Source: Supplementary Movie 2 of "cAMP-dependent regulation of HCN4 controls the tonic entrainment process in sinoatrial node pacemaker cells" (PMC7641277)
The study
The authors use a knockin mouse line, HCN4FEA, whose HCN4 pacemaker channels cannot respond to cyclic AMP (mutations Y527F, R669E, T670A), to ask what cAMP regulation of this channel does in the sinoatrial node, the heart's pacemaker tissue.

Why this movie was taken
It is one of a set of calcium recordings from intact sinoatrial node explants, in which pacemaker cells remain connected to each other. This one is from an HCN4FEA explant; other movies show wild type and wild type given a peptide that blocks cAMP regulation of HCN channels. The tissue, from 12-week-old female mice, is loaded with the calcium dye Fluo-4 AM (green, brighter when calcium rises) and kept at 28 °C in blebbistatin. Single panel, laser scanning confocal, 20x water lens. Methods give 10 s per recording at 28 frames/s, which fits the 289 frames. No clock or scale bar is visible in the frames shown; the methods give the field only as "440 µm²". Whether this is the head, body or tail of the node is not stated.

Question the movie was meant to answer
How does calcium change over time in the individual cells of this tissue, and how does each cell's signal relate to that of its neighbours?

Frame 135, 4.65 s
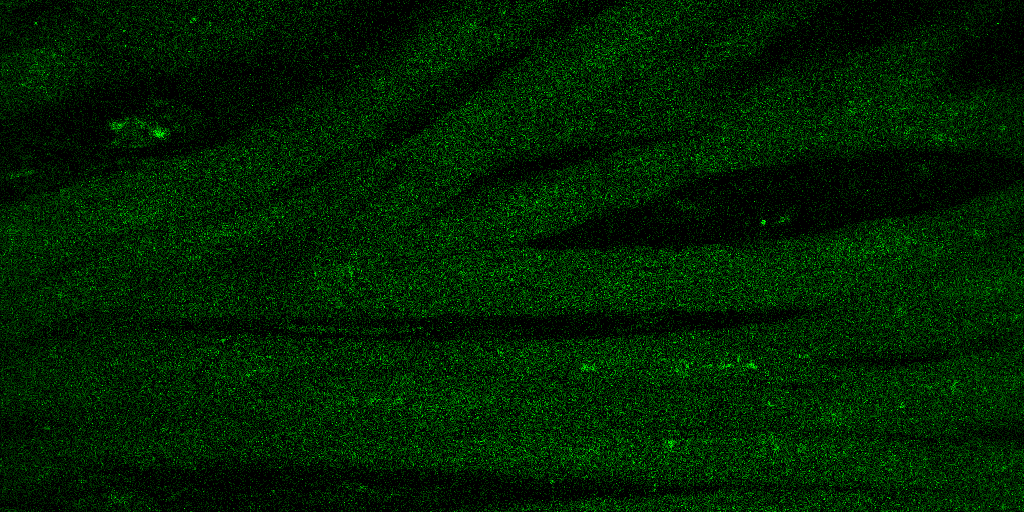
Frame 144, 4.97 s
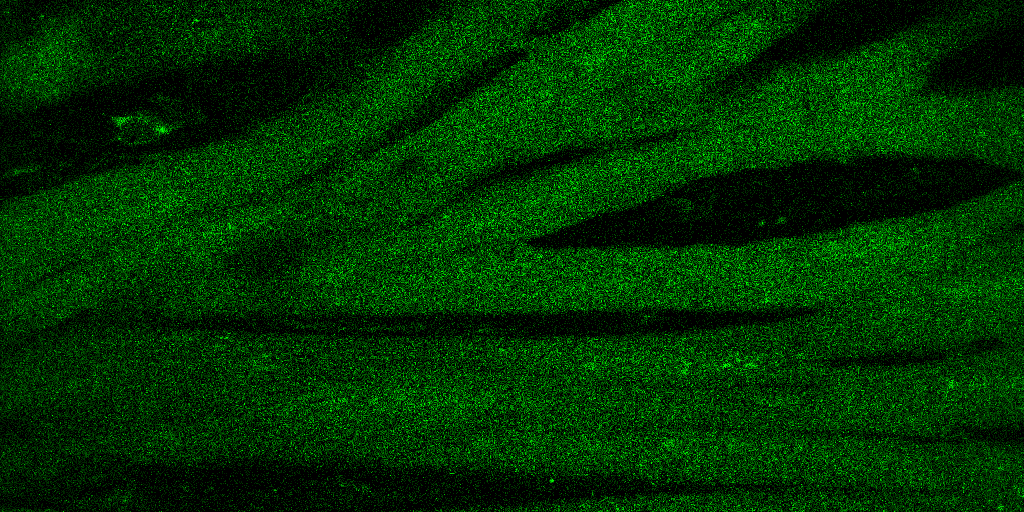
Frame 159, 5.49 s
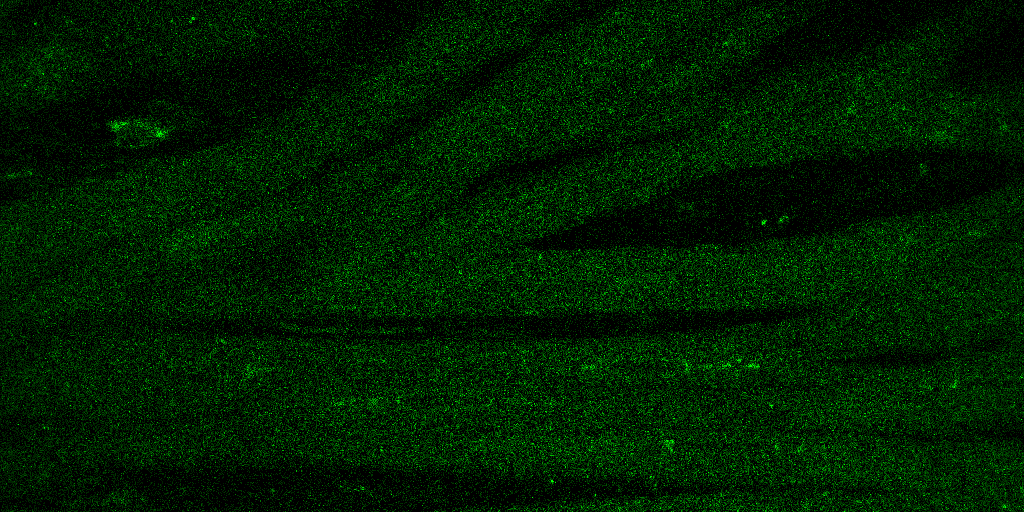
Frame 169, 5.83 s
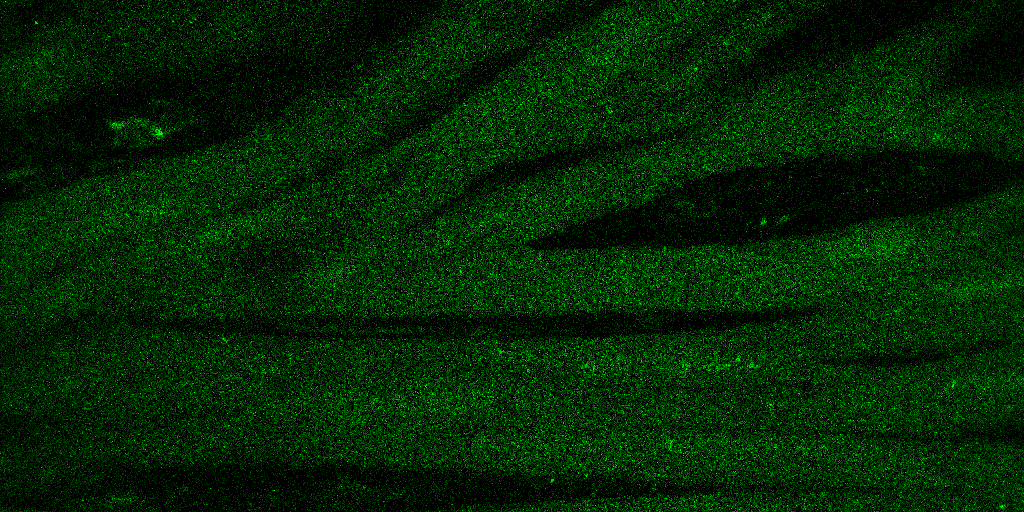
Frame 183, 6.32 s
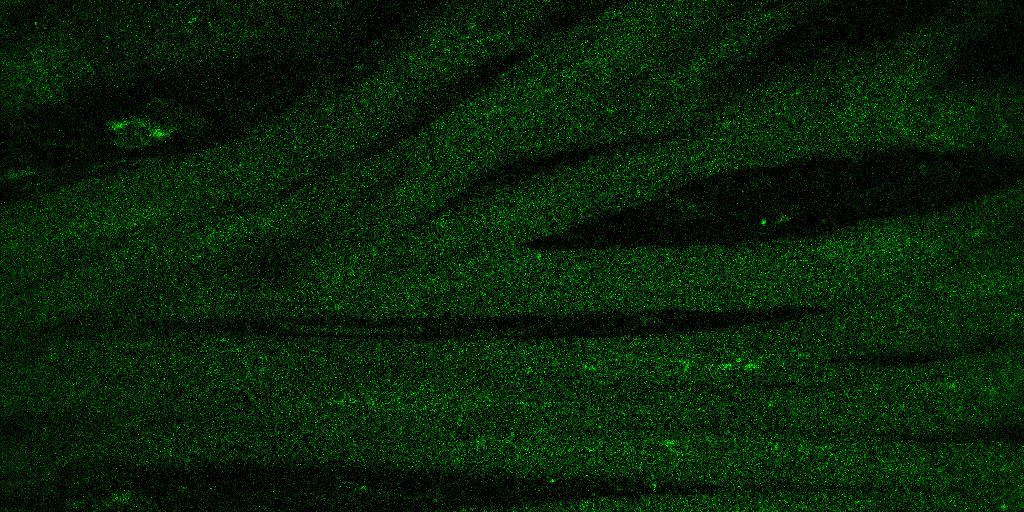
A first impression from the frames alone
Local releases in separate cells cluster just before the next beat, even when the diastole is prolonged. Seen: in the long pause after the early beat, faint patches at 5.45 to 5.49 s disappear by 5.56 s. Then about four compact releases stand out in separate upper strands at 5.69 s, in the same frame in which the lowest strands start their upstroke. Multi-cell clusters also precede beats at 1.01 and 3.12 s. The notes explain their return by refilling about 0.28 s after a beat, but a pure refill clock does not predict a second synchronized cluster next to the beat. Inference: late diastolic depolarization shared through gap junctions may trigger release in several cells, for instance through low-voltage calcium channels, so release would follow membrane drive rather than lead it. The opposite order, releases adding exchanger current, remains possible. Early beats and the fast run mostly lack such clusters, so they are not required for a beat.

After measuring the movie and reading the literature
Calcium patches follow the last beat, not the next
In one recording of pacemaker tissue, small local calcium releases become more frequent the longer it has been since the last beat, and this build-up is enough to explain the apparent cluster just before a beat without any extra signal from the coming beat.

What cannot be tested here comes first: no voltage, store calcium or drug data exist, so cause is inferred, and the timing test rests on one movie.

Pacemaker cells release small puffs of calcium between beats. The first reader saw about four just before the beat at 5.69 s, after a quiet stretch, and proposed that a shared pre-beat depolarisation triggers several cells together.

The puffs are real and far above noise. But two of the four start one or two frames earlier, weaker puffs fill the supposed gap, and two lie in one strand with no visible border. The apparent simultaneity with the lowest strands is a scanning effect: the frame is painted top to bottom, and the onset falls at a different row each beat.

Cycle length varies from 0.28 to 0.50 s, so two clocks can be compared. In 23 of 25 cycles, time since the last beat predicts held-out releases better than time to the next (188 releases). Knowing time since, time to the next adds nothing (P = 0.14-0.54), while the reverse addition is strong. The final 1.5 frames show a rate 0.75-fold of expectation (CI 0.50-1.15), with 99% power to see a doubling. The last two observable frames of 14 long cycles hold 58 releases against 59.0 expected, and the pause itself 7 against 5.3. Distant sites do not coincide significantly (P = 0.06-0.39).

Several results weaken this. The separation leans on comparing long with short cycles: within long cycles held-out prediction favours time since in 10 of 14, and within short cycles the clocks cannot be told apart, one threshold leaning the other way (2 of 11). At matched phase short cycles have fewer releases (P = 0.016) and the rate drifts down (P = 0.002), so time since the beat is not the whole rule. Allowing for drift or cycle level, the pre-beat ratio centres near 1 for the larger samples, but for the 50 strong events it is 1.96 with a wide interval (0.73-5.23). A moderate pre-beat rise, or a trigger in the last 15 ms, remains possible.

I therefore judge pre-beat triggering not supported, rather than disproved, and recovery since the last beat sufficient at about 75%.

Other movies cannot settle the timing. The paper reports diastolic releases and shows pre-beat patches in Fig. 6a, without a timing analysis found in the parts read; Fig. 10 and the supplement add none. Build-up of local release after store refilling is established in isolated cells (PMC3695077). What is left is the same pattern in connected mutant cells.

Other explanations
1. Shared late depolarisation triggers release in several cells (first reader): about 12%. For: known claim in single cells (Huser 2000, as cited in PMC4373508); strong-event ratio 1.96 with a wide interval (0.73-5.23); pairs P = 0.06 at the middle threshold; short cycles alone do not separate the clocks. Against: no significant pre-beat excess in any of the models at any threshold.
2. Releases advance the beat through exchanger current: about 8%. For: reported in isolated cells (PMC3695077). Against: no pre-beat excess, and the driving cells may lie outside the field.
3. Slow drift of store loading or of cell state over the movie changes the rate: likely as a modifier, not a rival for the timing (0.72-fold per 100 frames, P = 0.002).
4. Onset light mistaken for releases: some detections in the last ~0.4 frame; not the frame-165 patches, two of which start earlier.
5. Noise: excluded.
Remaining 5%: other.

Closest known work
Nearest: PMC3695077 (opened), Monfredi 2013, single rabbit pacemaker cells: the beat empties the store and interrupts local releases; refilling brings a growing, partly synchronised ensemble until the next beat. Same: build-up timed from the last beat. Different: isolated cells; release timing there is linked to cycle length. Left as new: the same build-up measured across a field of connected cells in the HCN4FEA mutant, in one movie.
PMC5612473 (opened): release timing from the prior transient in guinea-pig and rabbit cells; warns that late releases merge into the onset.
PMC4373508 (opened): review; T-type channels as spark triggers (Huser) and the opposing result (Vinogradova).
PMC10150214 (opened): review of heterogeneous local releases in intact node, citing Bychkov 2020 (PMC9665107, tried, not available).
PMC7641277 (source, opened).

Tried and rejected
First beat detector failed on Movie 3 (65 false beats); replaced (41 beats). Per-cycle counts in a check mixed cycles of similar length; corrected in checks by indexing beats and merging split events. Detections within 0.4-0.5 frame of a beat dropped as onset contamination. Previous cycle length did not predict the rate (P = 0.34-0.70). My first statement that fast cycles lack pre-beat releases was too strong: 9 of 11 have at least one. Distances were left in pixels because the field size is ambiguous.

